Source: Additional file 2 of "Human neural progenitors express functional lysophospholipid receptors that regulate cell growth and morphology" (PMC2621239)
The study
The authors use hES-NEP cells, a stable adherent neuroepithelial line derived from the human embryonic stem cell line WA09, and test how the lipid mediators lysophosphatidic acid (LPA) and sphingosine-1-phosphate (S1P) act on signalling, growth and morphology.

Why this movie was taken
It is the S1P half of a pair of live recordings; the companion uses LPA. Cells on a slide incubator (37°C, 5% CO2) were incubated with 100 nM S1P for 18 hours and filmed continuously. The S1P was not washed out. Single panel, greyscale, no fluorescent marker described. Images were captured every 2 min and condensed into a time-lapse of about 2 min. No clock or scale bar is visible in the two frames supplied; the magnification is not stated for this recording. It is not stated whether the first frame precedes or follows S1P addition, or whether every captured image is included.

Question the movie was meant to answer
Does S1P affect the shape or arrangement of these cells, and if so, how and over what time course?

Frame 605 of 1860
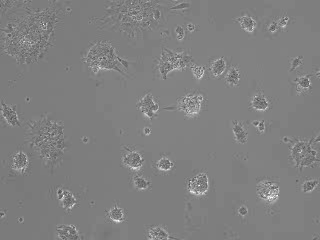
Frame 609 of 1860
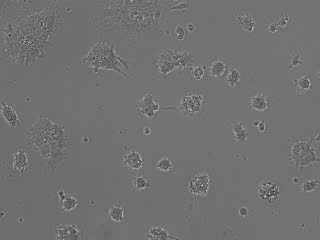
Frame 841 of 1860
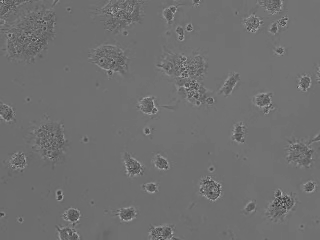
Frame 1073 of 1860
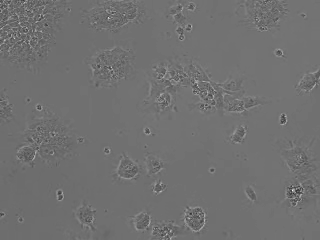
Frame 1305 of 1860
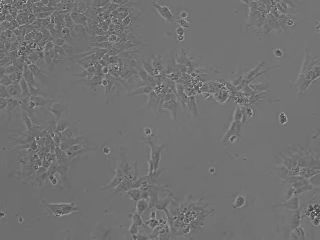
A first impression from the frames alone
Recovery order may be U-shaped with size: the largest groups and a single cell spread before compact mid-sized clusters. Seen: the corner aggregate flattens to a sheet by about 955-1008, and the lone cell is already triangular or spindle-shaped at 955-1073. The lower rounded cluster stays compact until about 1114-1167, and the small lower-central groups open mainly at 1114-1273. This modifies the earlier reading that recovery simply starts with large groups. Inference: a lone cell has no cell-cell cohesion to overcome and a large aggregate keeps a broad base, while a mid-sized ball has high cohesive surface tension and little base. If so, tissue geometry as well as receptor desensitisation sets recovery time.

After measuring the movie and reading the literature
No sign of U-shaped recovery after S1P
Rounded neural progenitor groups flatten again at different times in S1P, but the biggest did not spread first and a mid-sized ball was among the earliest; because groups soon touch, only 5 of 26 gave a clean time, so size dependence stays largely untested.

The test this claim needs, spreading time against size in groups that have not touched, can barely be run here. Of 26 tracked objects, 5 spread before contact or the end of their track. What follows is therefore a failure to support the claim, not a strong refutation.

In S1P these neural progenitors retract into rounded groups and later flatten. The reader proposed that the largest groups and a single cell recover first and mid-sized balls last. Several sightings are right: the lower ball opens late, at 1113-1165, and a lone cell is elongated or triangular at 957-1093. The window has no brightness step and little drift.

The ordering does not hold. The corner aggregate was already a broad patch at 613 and gained about a tenth in area by 1009; what appeared then was visible cell outlines. By area, the 3 large groups with clean times pass 1.3-fold at 1093-1117. Two mid-sized balls open earlier: one at 837 and one, judged by eye, by 693-757. The lone cell rounds again near 900 and 1113 and is stably larger only from 1201. Of three lone-looking objects it is the only one that spreads while followed, though the others may be dead.

With censoring, the curvature has the wrong sign for a U (-0.73, p=0.22). A larger-earlier trend (p=0.07) fades to p=0.49 without the never-spreading lone objects. Uncensored onsets from 13 groups, 8 already touching, lean the other way (rho 0.45, p=0.12). Neither is reliable. In the LPA movie one ball opens very late, as the reader would predict, but another opens early and large groups never balled up.

I read this as staggered reversal of contraction, with the apparent order coming from a few examples. ROCK dependence of the rounding is the paper's result. The cause of the stagger is untested; initial contrast and neighbour distance did not predict it. Cohesion was never measured. The authors invoke lipid persistence, do not analyse size, and show a sheet beside balls at 8 h in Figure 7. Related papers describe variable onset in single cells and a monotonic radius effect in aggregates.

Limits: one field per lipid, hand-set tracks, early contact, unknown viability.

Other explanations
(a) U-shaped size law from cohesion and base area. For: lower ball opens late, lone cell elongates by 957, one LPA ball very late. Against: two mid-sized balls open early, 3 of 3 clean large groups pass only at 1093-1117, 2 of 3 lone-looking objects never spread while followed, quadratic sign wrong. About 7%; not excluded, because power is low.
(b) A monotonic size effect, either way. For larger-earlier: Cox +0.63, p=0.07. For larger-later: raw rho +0.45, p=0.12. The two disagree in sign and both depend on contact and censoring. About 15%.
(c) Dead or mitotic small objects. For: dark, immobile, never spreading. Against: no marker. If true, single-cell evidence falls to n=1.
(d) Display or focus change. Against: no brightness step inside 609-1273. About 5%; the corner's 'flattening' is mainly a change in visible borders.
(e) Position-dependent S1P loss or desensitisation: not testable here.

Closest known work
PMC2621239 (opened): nearest; same movie, same reversible rounding and recovery, no size analysis. Nothing is left as new beyond noting staggered timing in its movie.
PMC4357610 (opened, passages): same laboratory and cells, cites the reversible rounding; no recovery order.
PMC6369430 (opened, passages): isolated cells start spreading after a variable lag and some never engage; similar scatter, but freshly plated other cell lines and no lipid.
PMC5691206 (opened, passages): wetting model in which aggregate spread area grows at a rate proportional to radius; size-dependent and monotonic, not U-shaped; different cells.
PMC3622317 could not be opened.

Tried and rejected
My first report called 13 groups isolated; a check shows that 8 of those 13 had already touched a neighbour in the mask, so their onsets are contaminated. It also said nearly all groups had been measured and suggested flatness and contact as drivers; both statements are withdrawn. Loose segmentation merged neighbours and label propagation split sheets. Automatic tracks ended mostly in fusion; a 33-fold rise was a speck absorbed by a neighbour. Halo and contrast onsets (6 and 7 objects) showed no size relation (rho -0.20, p=0.70; 0.04, p=0.94). With lone and small non-spreaders entered as if their censoring times were onsets, the raw quadratic was +86, p=0.066, meaning mid-sized EARLIER, opposite to the claim. The cross-section has the smallest class round throughout (solidity 0.95, 640-1280), possibly dead cells. Waypoints, and the times of about 700 (ball) and 977 (lone cell), were set by eye, unblinded.

